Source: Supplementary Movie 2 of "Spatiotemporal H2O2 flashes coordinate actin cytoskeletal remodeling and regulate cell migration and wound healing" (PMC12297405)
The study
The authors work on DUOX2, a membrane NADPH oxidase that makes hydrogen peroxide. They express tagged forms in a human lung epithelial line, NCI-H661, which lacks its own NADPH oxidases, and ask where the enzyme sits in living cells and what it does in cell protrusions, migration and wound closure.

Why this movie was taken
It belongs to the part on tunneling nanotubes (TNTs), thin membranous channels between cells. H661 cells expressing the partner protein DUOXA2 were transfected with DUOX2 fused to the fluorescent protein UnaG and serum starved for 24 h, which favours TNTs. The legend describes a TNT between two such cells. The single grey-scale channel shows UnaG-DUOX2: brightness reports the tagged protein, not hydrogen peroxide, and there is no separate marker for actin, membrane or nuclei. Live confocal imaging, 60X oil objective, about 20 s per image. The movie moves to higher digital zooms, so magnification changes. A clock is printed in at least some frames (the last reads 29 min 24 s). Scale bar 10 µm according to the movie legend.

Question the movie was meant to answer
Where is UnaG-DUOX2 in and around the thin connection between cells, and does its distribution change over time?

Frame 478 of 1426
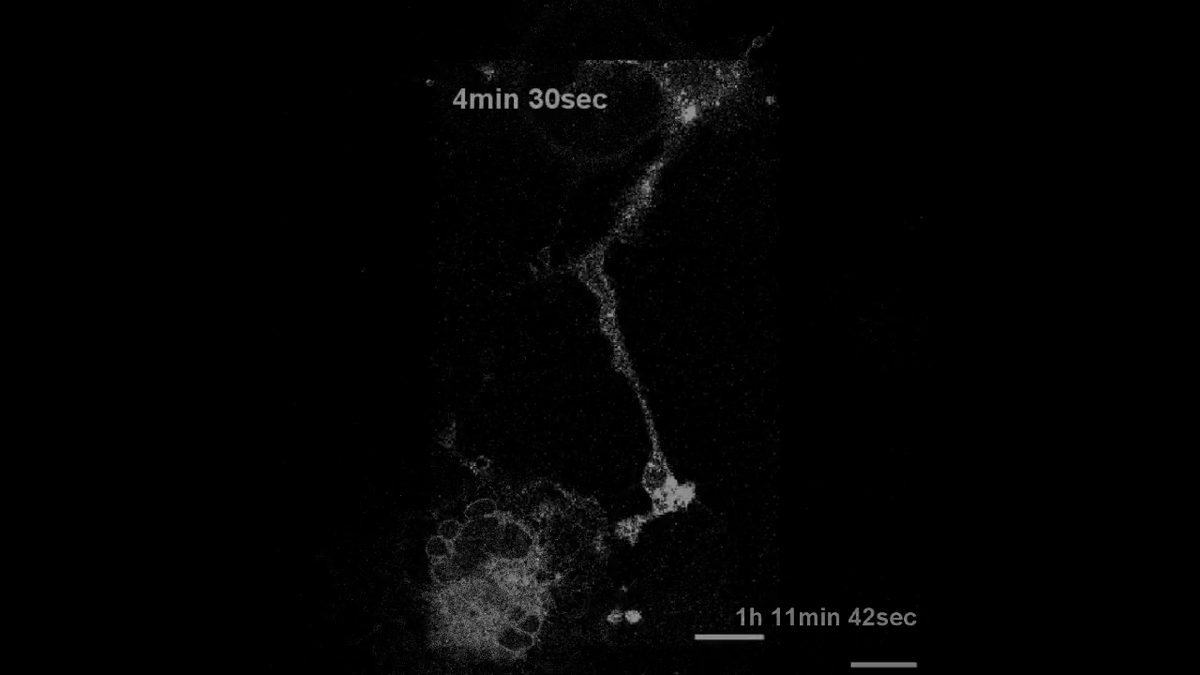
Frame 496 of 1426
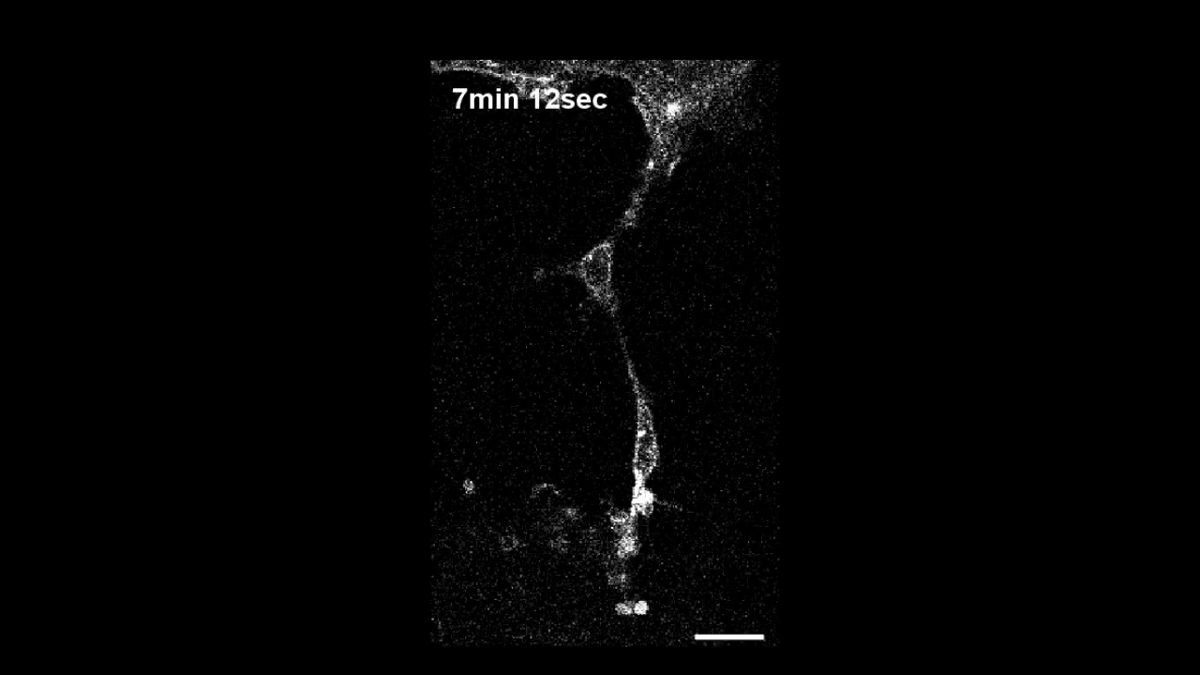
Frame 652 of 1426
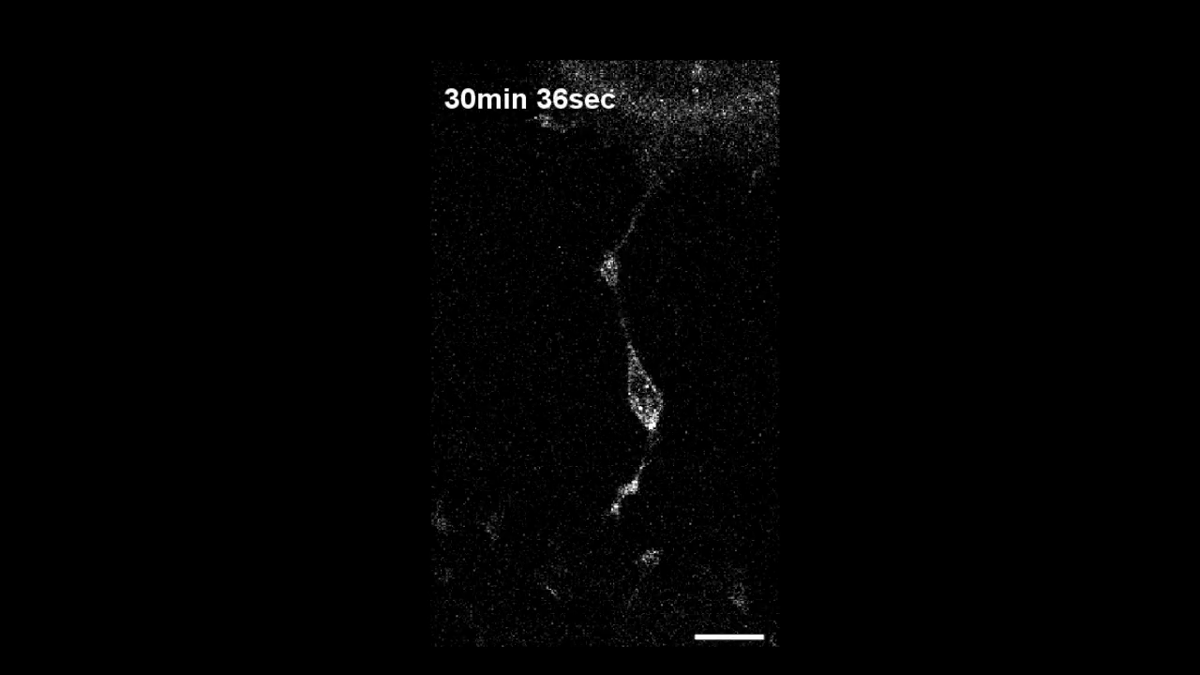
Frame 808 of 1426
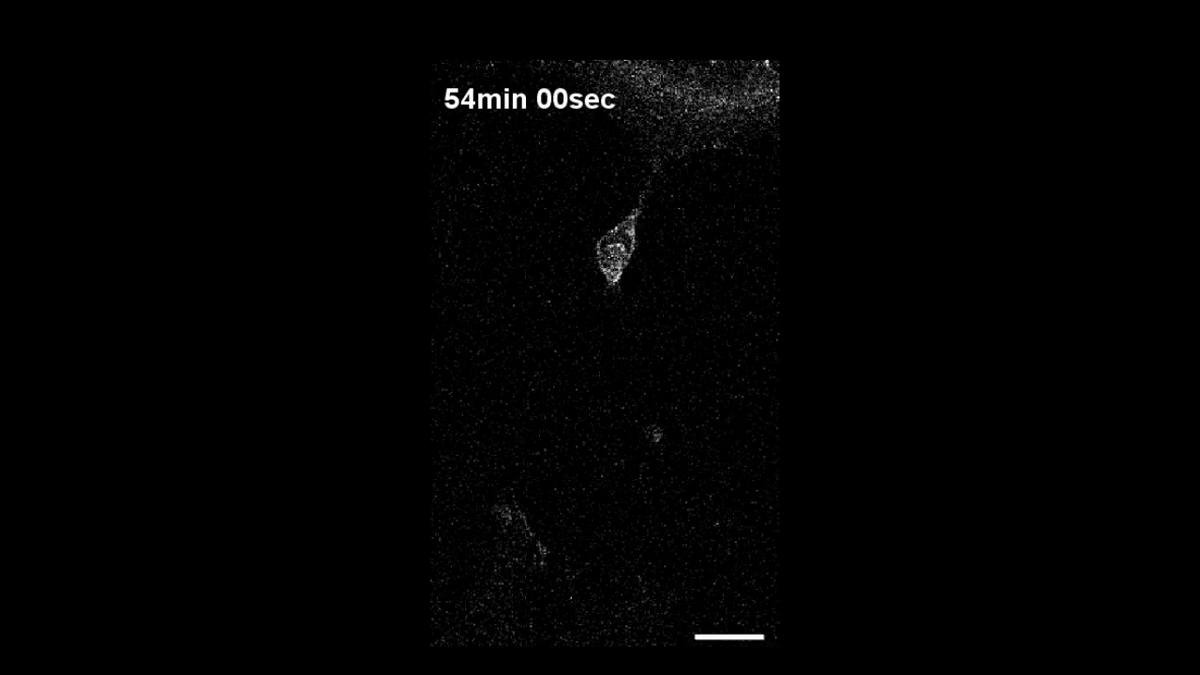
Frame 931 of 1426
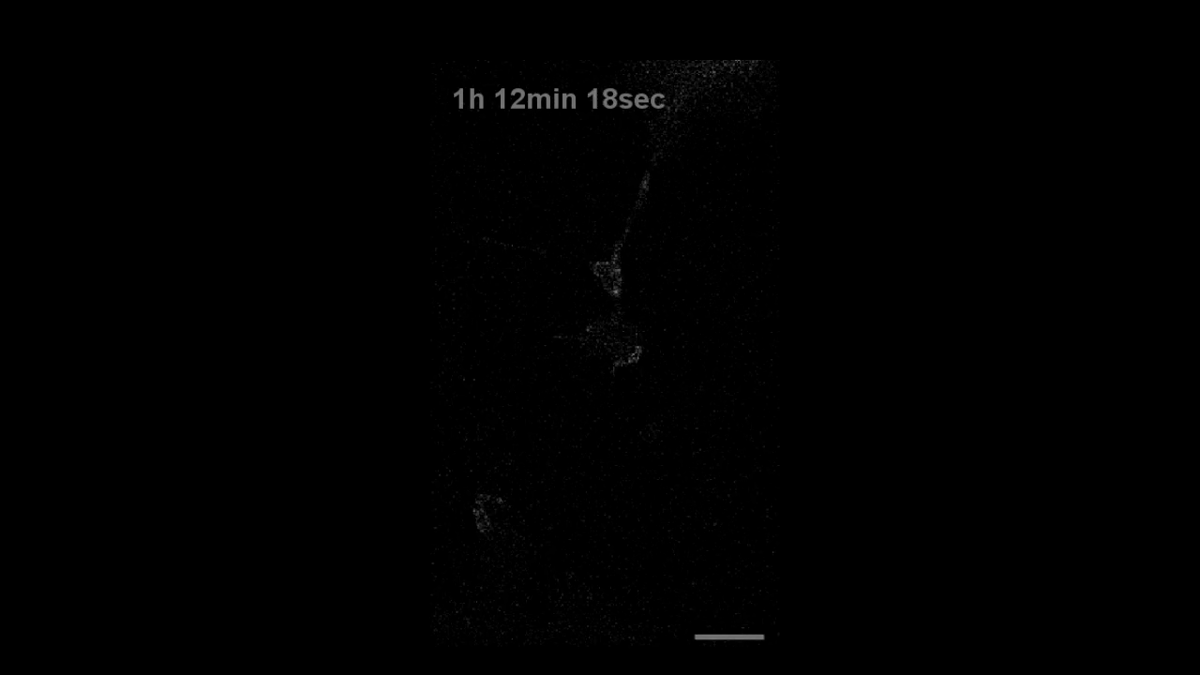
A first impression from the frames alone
The process keeps a fixed elbow, and a side arm reappears there on the same side at widely separated times. Seen: the process bends at a side-branch point at the start (frames 478-499). In the sampled frames this point stays almost in place while the distal part is remodelled and withdrawn over tens of µm (605-712). The withdrawing bulge stops close to it (748-808). A thin arm leaves this point on the same side at about 7 min, at about 39-40 min (frame 712), and as a long fine strand at about 1 h 11 min (frame 925), after the process has collapsed and regrown. The notes call the branch lost and later describe a new side strand; they do not link the sites. Inference: a durable substrate anchor or remnant fibre survives retraction, sets where withdrawal stops, and seeds regrowth. Such a positional memory could let the cell re-probe the same neighbour.

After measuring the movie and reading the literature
A retracting cell arm keeps one bend
In one cell, a long thin arm kept a bend at nearly the same spot while its far end withdrew, and after a sheet of membrane spread there and collapsed the arm bent again within about 1.6 micrometres of that spot; what holds the bend was not tested.

No adhesion marker, reflection image or cutting experiment exists for this movie, so what holds the elbow cannot be tested here. What follows concerns one process in one cell; 0 of 3 other movies opened show a matching case.

The bend is real and lasting. After correction with a static speck, the spur at the elbow moves 0.3-0.4 µm along the process in up to 35 minutes, frames 487-721, while a bulge travels tens of micrometres. It is not fixed throughout: early on, as the side arm fades about tenfold, the bend moves 2.4 µm sideways toward the axis, then holds. After frame 721 the bulge overlaps it and the spur may be the bulge's own edge, so the later agreement is weaker evidence. A second side-arm site lies on the right, so the elbow is the strongest but not the only one.

Side arms appear at about the same base in 3 of 3 episodes. They are not shown to be one arm. The last slopes 17 degrees instead of about 0 and misses the old tip by about 2 µm, although its base agrees within about 1 µm; it is drawn out as a lamella collapses. The second is too short to give a direction.

Withdrawal pauses at elbow level for at least 2.7 minutes in frames 844-862, later than the first reader said, then passes it by about 1.3 µm. A faint thread runs on to a remnant on the glass, above random lines in 5 of 6 windows, or 3 of 6 after correction for multiple tests, on a line chosen after viewing. New filaments reach along it, but the lamella first spreads sideways and in frame 913 one of two filaments points elsewhere. The bend re-forms within 1.6 µm in 1 of 1 event; chance within a small lamella was not modelled.

The best reading is ordinary attachment to the glass at or near the elbow, a retraction fibre left by withdrawal, and respreading over the same ground. That the fibre steers regrowth, or serves as memory for the neighbour, is untested.

The paper uses a still of this process in Fig. 2i for vesicles and says nothing of the bend in the passages searched. Respreading over a cell's own retraction fibres, reusing integrin scaffolds, is published, as are migratory footprints and nanotubes bending at anchors. This is a single new example of a known behaviour.

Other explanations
1. Drift or recropping makes the elbow look fixed. Against: spur follows the speck while the bulge moves tens of µm. 0.03.
2. Suspended tube with an intrinsic kink. Against: fixed spur and remnant; a spread lamella appears in the same focal plane. Not tested by z-stack or reflection. 0.12.
3. The elbow re-forms nearby by chance or because the stump and lamella confine it. For: n = 1, lamella only about 10-15 µm across, offset 1.6 µm. No chance model was run. 0.4 for the re-formation part.
4. A feature or debris on the glass, not the cell's own remnant, holds the bend. Not separable here; compatible with anchoring. 0.25.
5. The last strand is the early arm returning. For: same side, base within 0.2-1.0 µm. Against: 17 deg against -0.4 deg, about 2 µm off at the tip, pulled out of a collapsing lamella. 0.15.
6. Bleaching explains part of the arm's fading. Not corrected; does not explain the bend.
These overlap and do not sum to 1.

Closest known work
Nearest: PMC10920918 (opened): cells respread across their own still-attached retraction fibres, with paxillin recruited to the existing alphaV-beta5 integrin scaffold. Same: left-behind fibre then respreading. Differs: adhesion markers and counts there; no long bent process. What is left as new here is only one unmarked example in a TNT-like process with a pause and a bend at about the same site.
PMC8257581 (opened): cells leave long-lived footprints that draw them back; whole-cell scale on patterns.
PMC5455910 (opened): nanotubes anchor and bend at micropillars; no withdrawal or reuse in the passages read.
PMC4167701 (opened): filopodial shaft adhesions mature under cyclic lamellipodia.
PMC10397319 (abstract only): migrasomes at ends or branch points of retraction fibres.

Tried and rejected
Overview-to-zoom image registration: low, inconsistent scores. Low-threshold tip tracking: noisy, replaced by a relative threshold, which jumps between beads before about frame 750. Remnant as drift marker: y scatter 4.9 px, so the speck was used. Elbow fixity after frame 721 as independent evidence: rejected, bulge overlap. Continuous outer arm throughout: rejected, background in 793-892. One returning arm: rejected on direction and origin, though its base agrees. Not run: bleaching correction, chance model for re-formation, z position, frames between the sampled ones.

